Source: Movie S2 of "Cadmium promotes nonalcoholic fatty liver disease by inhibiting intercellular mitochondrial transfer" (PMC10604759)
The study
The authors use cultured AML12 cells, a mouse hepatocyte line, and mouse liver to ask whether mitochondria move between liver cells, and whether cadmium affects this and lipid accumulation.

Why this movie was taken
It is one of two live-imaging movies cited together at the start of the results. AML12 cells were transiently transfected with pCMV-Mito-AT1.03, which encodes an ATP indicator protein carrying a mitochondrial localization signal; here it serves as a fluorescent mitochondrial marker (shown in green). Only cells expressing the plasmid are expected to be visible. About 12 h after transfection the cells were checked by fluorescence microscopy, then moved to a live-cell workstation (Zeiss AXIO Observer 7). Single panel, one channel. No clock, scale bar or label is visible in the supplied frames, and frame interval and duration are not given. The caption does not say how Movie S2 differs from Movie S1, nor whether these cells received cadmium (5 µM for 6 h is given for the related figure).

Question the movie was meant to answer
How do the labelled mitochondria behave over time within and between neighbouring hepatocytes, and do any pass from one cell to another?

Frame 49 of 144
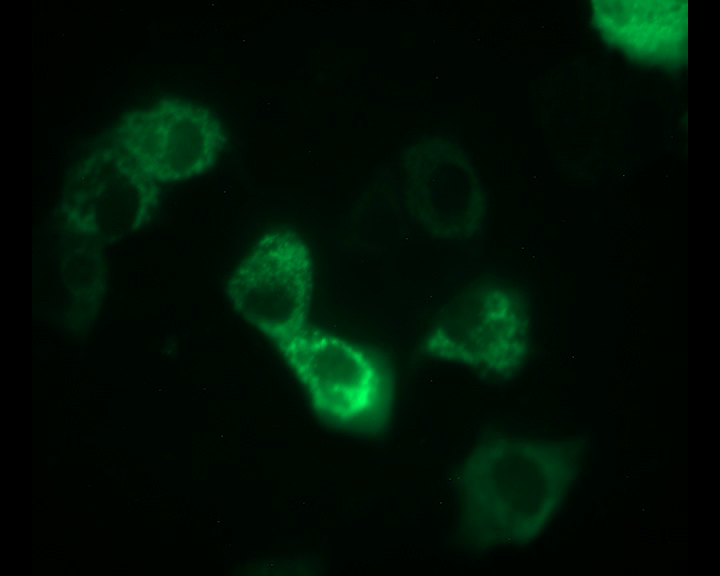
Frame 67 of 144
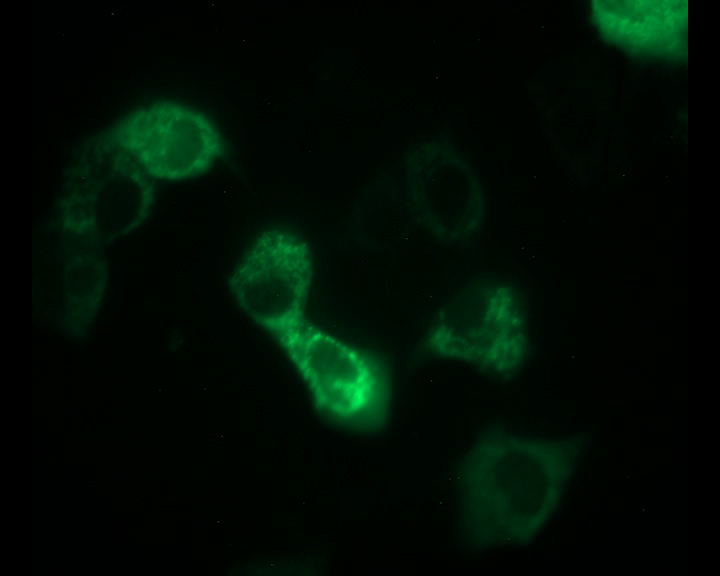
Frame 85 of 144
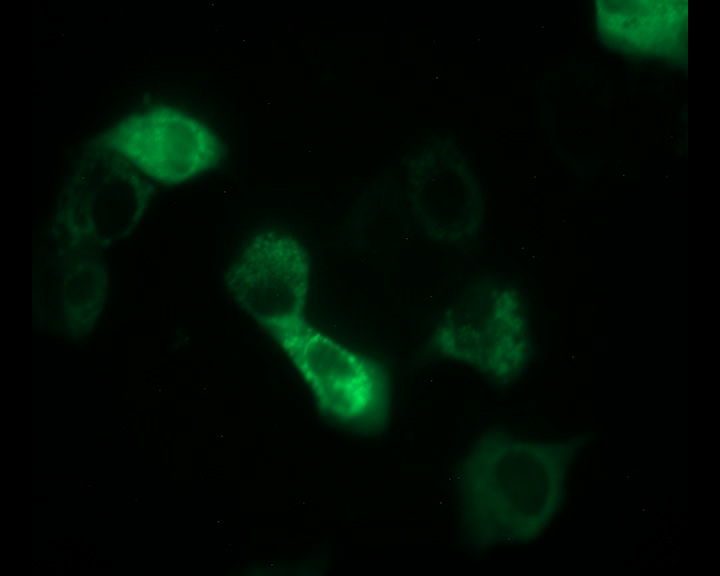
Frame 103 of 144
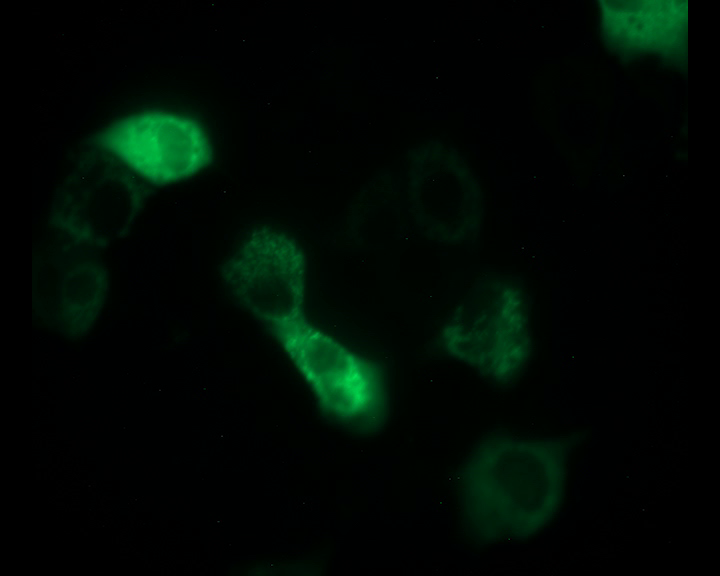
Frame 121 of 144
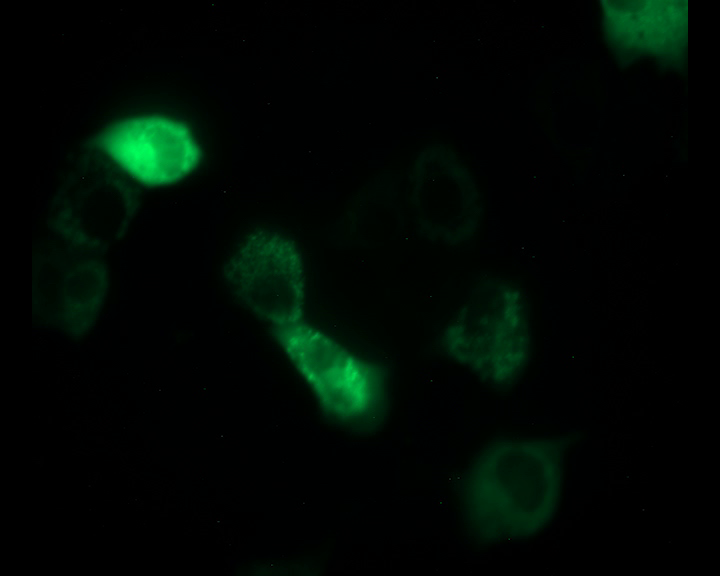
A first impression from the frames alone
A mitochondrial network dissolves into a bright haze while total light rises and the cell shrinks. Seen: distinct threads around frame 31 blur from about 49, the signal becomes nearly uniform with brightening over the nucleus by 85, then the cell contracts and saturates the display on one side of the nucleus. The notes measured total light roughly doubling while most cells dim. Stacking alone should not add light in a widefield image. Inference: sensor may be made but not imported, as when membrane potential falls, or released from mitochondria. A further possibility depends on the filters: matrix ATP is reported to be lower than cytosolic ATP in other cultured cells, so an ATP sensor moving to the cytosol could gain FRET and brighten without new protein.

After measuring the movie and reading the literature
Mitochondrial marker floods one shrinking liver cell
In one of twelve filmed cells or cell boxes, the green mitochondrial marker at least doubles and fills the cytosol and nucleus over threads that are still there at first, most likely because new marker is made faster than it enters mitochondria, and the cell then shrinks.

What cannot be tested comes first: the movie has one channel, no stack, no potential dye and no block of protein synthesis, so every cause below is inferred, from one cell.

The observation stands for 1 of 12 boxed objects. The target's total green signal rises 338 to 946 thousand counts within its outline, its bright area falls 31%, and its nucleus goes from 0.67 of the cytoplasm to parity by frame 73. A looser box gives a two-fold rise. Ten of 12 boxes fall to 0.15-0.56 of their start, so exposure or scaling is excluded. One other faint, far-left cell also rises 2.8-fold, but it is at the frame edge, drifts into its box, and keeps a dark nucleus.

'Dissolves' overstates it. Haze lowers relative texture even when threads are intact. Absolute thread contrast, corrected with a diffuse S1 cell, stays within 0.81-1.16 of its start to frame 91, while a threaded neighbour falls to 0.51. Uncorrected contrast dips at frame 71. From about 85-90 rounding and edges spoil the measure, so later loss remains possible.

Brightening (from 29-33) precedes contraction (97). The adjoining cell loses far too little light to be the source.

My best account is continuing synthesis with incomplete import, about 65%. Movie S1 fits: 1 of 9 boxes lights up from near dark, as haze. In one S1 cell signal falls 418 to 161 within two frames, leaving puncta, which looks like membrane rupture draining a soluble pool; that is inference from one cell. The whole thread-to-haze event does not repeat in S1 (0 of 1 movie).

Several results restrain this. Held thread contrast suggests import continues in part. Failed import adds no light by itself, yet the slope steepens about six-fold. Overload does not explain an S1 cell that is diffuse when dim. FRET brightening has no firm bound here, so release plus brightening is still open.

The paper shows the bright end state in Fig 1A without comment; I found no discussion in the passages read, and Figs 2, 4 and 9 use other labels. Matrix reporters turning cytosolic and nuclear on import failure are published (PMC10284689; PMC6953047), although well-targeted mt-sfGFP did not leak. What remains new is only the order of events in one cell. The practical point is modest: in at least this cell, green light does not equal mitochondria, so brightness alone is weak evidence for transfer.

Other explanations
1) FRET/ATP or pH brightening of relocated sensor, about 12%, or as a modifier. Missing test: donor and acceptor channels; filters not stated in passages read. YEMK-ATeam ratio rose 0.79 on average from 0 to 5 mM ATP, acceptor up and donor down (ratio units); I found no acceptor-only bound for AT1.03, so 'too small' is a judgement. 2) Release of matrix sensor, about 10%: predicts falling thread contrast and no extra light; to about frame 85 contrast held. Late release not excluded. Combined with brightening (1) it could give both haze and light. 3) Rounding, thickening or defocus, about 8% as main cause: surely adds late blur; rise precedes contraction and the neighbour stays sharp, but no z-stack. 4) Scaling, exposure or clipping, about 2%: opposite signs within one image. 5) Light from the neighbour, under 2%: budget fails. 6) Under 2%, other. Phototoxicity, cadmium or lipofection stress could be upstream of any; untested.

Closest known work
Nearest: PMC10284689 (opened at passages). Transient MTS-EGFP loses mitochondrial and gains cytosolic and nuclear signal in human cells under GTPP (6 h), with import defects also seen for newly made Halo-tagged proteins. Same: matrix reporter found in cytosol and nucleus. Differs: drug-induced, scored across cells at an endpoint; here mitochondrial contrast does not fall early. Left as new: only the single-cell order of events, haze before shrinkage, in one untreated-or-unknown AML12 cell. PMC6953047 (opened at passages): Sirt4-sfGFP in cytosol and nucleus of 40% of HeLa cells, read as slow import; against a general rule, mt-sfGFP did not leak even at high expression. PMC7186936 (opened) and PMC12527034 (opened): ATeam behaviour only. PMC8718804 (listing only): blue-light effects on cells, a lead.

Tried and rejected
My earlier statement that every control cell dims: withdrawn after boxing all labelled objects. 'Unimported' as complete import failure: narrowed to incomplete import because corrected thread contrast holds. Relative texture as proof of dissolution: rejected, since added haze lowers it with threads intact. Frame-to-frame persistence of texture: not discriminating, the diffuse control also scores about 0.5-0.9. Contrast after about frame 85-90: discarded. Exposure or display gain and transfer from the neighbour: rejected.

